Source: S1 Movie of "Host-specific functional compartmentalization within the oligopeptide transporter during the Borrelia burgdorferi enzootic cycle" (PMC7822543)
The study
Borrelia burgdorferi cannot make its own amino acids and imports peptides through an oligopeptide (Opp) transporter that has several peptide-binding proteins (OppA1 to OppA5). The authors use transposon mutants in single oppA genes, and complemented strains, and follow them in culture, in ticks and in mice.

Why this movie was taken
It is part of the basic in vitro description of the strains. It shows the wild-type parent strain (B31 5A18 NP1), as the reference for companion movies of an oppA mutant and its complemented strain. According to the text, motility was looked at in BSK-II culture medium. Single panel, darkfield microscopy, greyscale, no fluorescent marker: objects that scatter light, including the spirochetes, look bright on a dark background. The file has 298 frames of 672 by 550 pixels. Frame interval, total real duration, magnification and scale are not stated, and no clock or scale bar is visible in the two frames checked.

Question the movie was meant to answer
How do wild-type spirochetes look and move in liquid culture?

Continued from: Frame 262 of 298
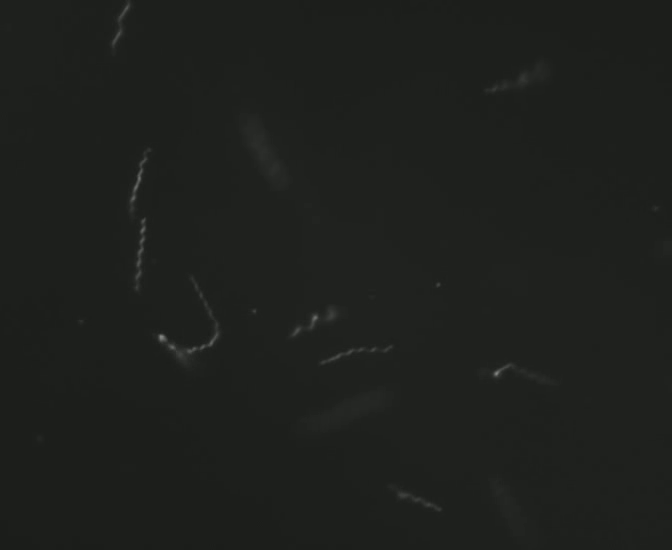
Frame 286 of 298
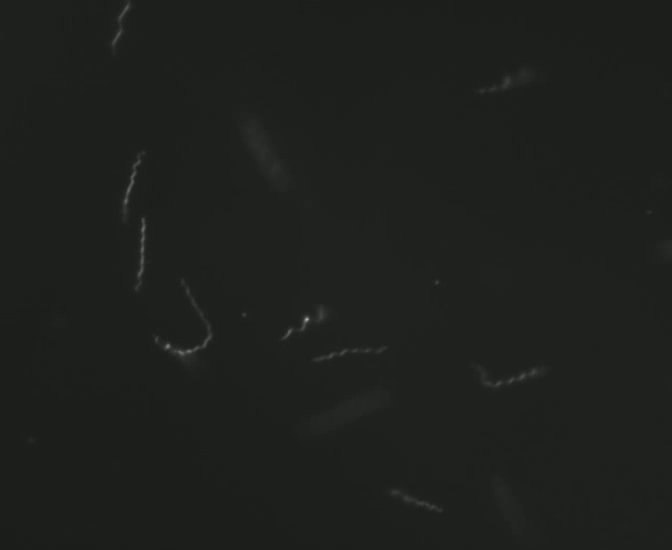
The far-side spirochete has rolled over with its polar bend retained. The bent tip comes into line with the body around frames 266 to 270 and shrinks to a bright spot at 274. It then emerges on the opposite side from 278, as the main body sharpens into crests and reverses its slope. This near-mirror change again favours body rotation driven by the periplasmic flagella, here much slower than the central cell's five-frame flip.

The central cell keeps its fold on the same side. Its elbow rounds into a U by 266, then tightens again by 286 as the upper arm straightens, so it is probably flexing without rolling over. It still overlaps the tilted cell, whose curled pole stays near its place, with no visible collision, so contact remains unproven.

The zigzag cell smooths by 274 and partly regains crests by 278, consistent with turning. The cell above moves further out of line with it, as a drifting neighbour would. None runs.

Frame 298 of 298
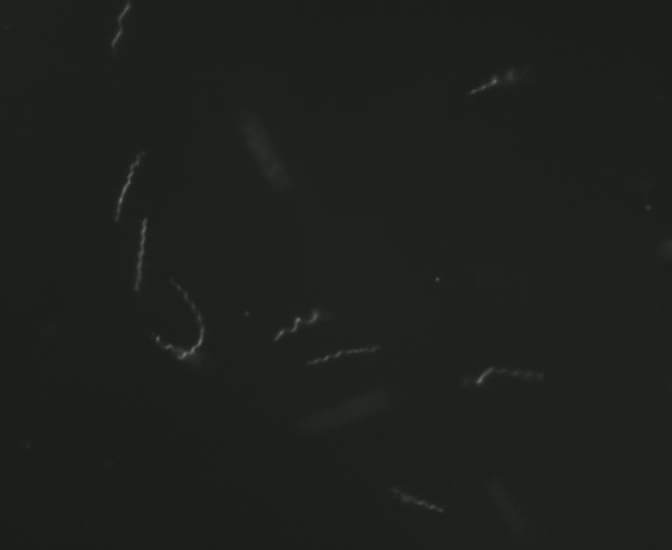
The far-side spirochete rolls over again with its polar bend retained, this time faster. Its tip bends one way until frame 290, shows an intense spot at 292, and by 296 to 298 the bend faces the opposite side while the body's slope reverses too. This second near-mirror flip further supports intermittent body rotation driven by the periplasmic flagella.

The central cell keeps its fold on the same side, but its straight upper arm bows outward from 296, again more like flexing than turning over. The wavy cell beside it, previously blurred at one end, sharpens there and loses its bright spot, probably levelling in depth. The zigzag cell smooths at 288 and regains crests.

The movie closes without a sustained run. These wild-type cells keep regular waves, and most roll or flex, so their motors are probably working; the upper-edge cell remains unexplained. In other work *Borrelia* swims better in more viscous media, so poor advance in liquid need not indicate a defect.

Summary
*Borrelia* moves with flagella enclosed in its periplasm. In other work, these shape the flat wave, and their motors roll the body, drive runs when the two polar bundles turn in opposite senses, and flex or twist it in place when they turn in the same sense (PMC7225975). Here, wild-type cells kept their regular waves while most rolled or flexed almost in place. The central cell was bent at frame 1, opened by 31 and bowed from side to side through about 157, at first about every nine frames and later unevenly. It folded by 172, turned over with its bend retained by 210 and again around 236 to 241, then tightened its fold from 249. The far-side cell held a polar hook from about 85 to 147; its bend then changed sides near 149, 161, 174, 190, 276 and 291. The zigzag cell cycled between crests and smooth views every three to five frames until about 176, nearly stopped around 190 to 213, then resumed. The tilted cell curled one pole, was almost quiet from about 55 to 173, swung round by roughly fifty degrees in about five frames, paused, and was active again from 194. Several cells drifted with particles, probably carried by the medium, while others held position, probably attached to the glass.

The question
The movie answers partly. Appearance is clear: wild-type cells are long, thin and regularly waved, with no clumps, and look zigzag, beaded or straight depending on orientation (frames 1, 157, 229). Movement is less clear. Cells bend (25 to 31, 167 to 172, 249 to 262) and probably roll (199 to 212, 236 to 241, 290 to 298), but no cell makes a sustained run in any part of the movie, and none clearly outpaces the drifting particles. Motor activity is therefore inferred, though abrupt, independent changes between neighbours favour it over flow and Brownian tumbling. Without a time or length scale, speed and rotation rate cannot be given. In the companion movies, cells of the mutant and the complemented strain also reshape mainly in place, but too few are in view to exclude a small difference.

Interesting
1. The zigzag cell's outer pole stays fixed from frame 1 to 298 while its other end shifts and its crests come and go, and the tilted cell swings about its curled pole. Both may be tethered by one pole while still turning, whereas the unchanging upper-edge cell may be stuck along its length or inactive. Fairly sure for the zigzag cell, moderately for the others. Test with blocked glass, adhesin mutants and a membrane-potential dye.

2. The central cell opens, then refolds near mid-body. In other work the two flagellar bundles overlap there (PMC7225975), so opposed bundles could meet at the fold, or a division site could be flexible. Flexing is fairly likely; the cause is uncertain. Test by imaging labelled flagella and septal peptidoglycan together, and by comparing a flagellar motor mutant.

3. Cells switch between active and quiet spells at different times: the zigzag cell halts just as the tilted cell restarts near 194, and the far-side cell keeps its polar bend through repeated turn-overs. Motors may pause or change direction independently in each cell, or changing contact with the glass may stall them. The switching is clear; its cause is a guess. Test with tethered single cells, a chemotaxis mutant locked in one rotation pattern, and fast three-dimensional imaging.

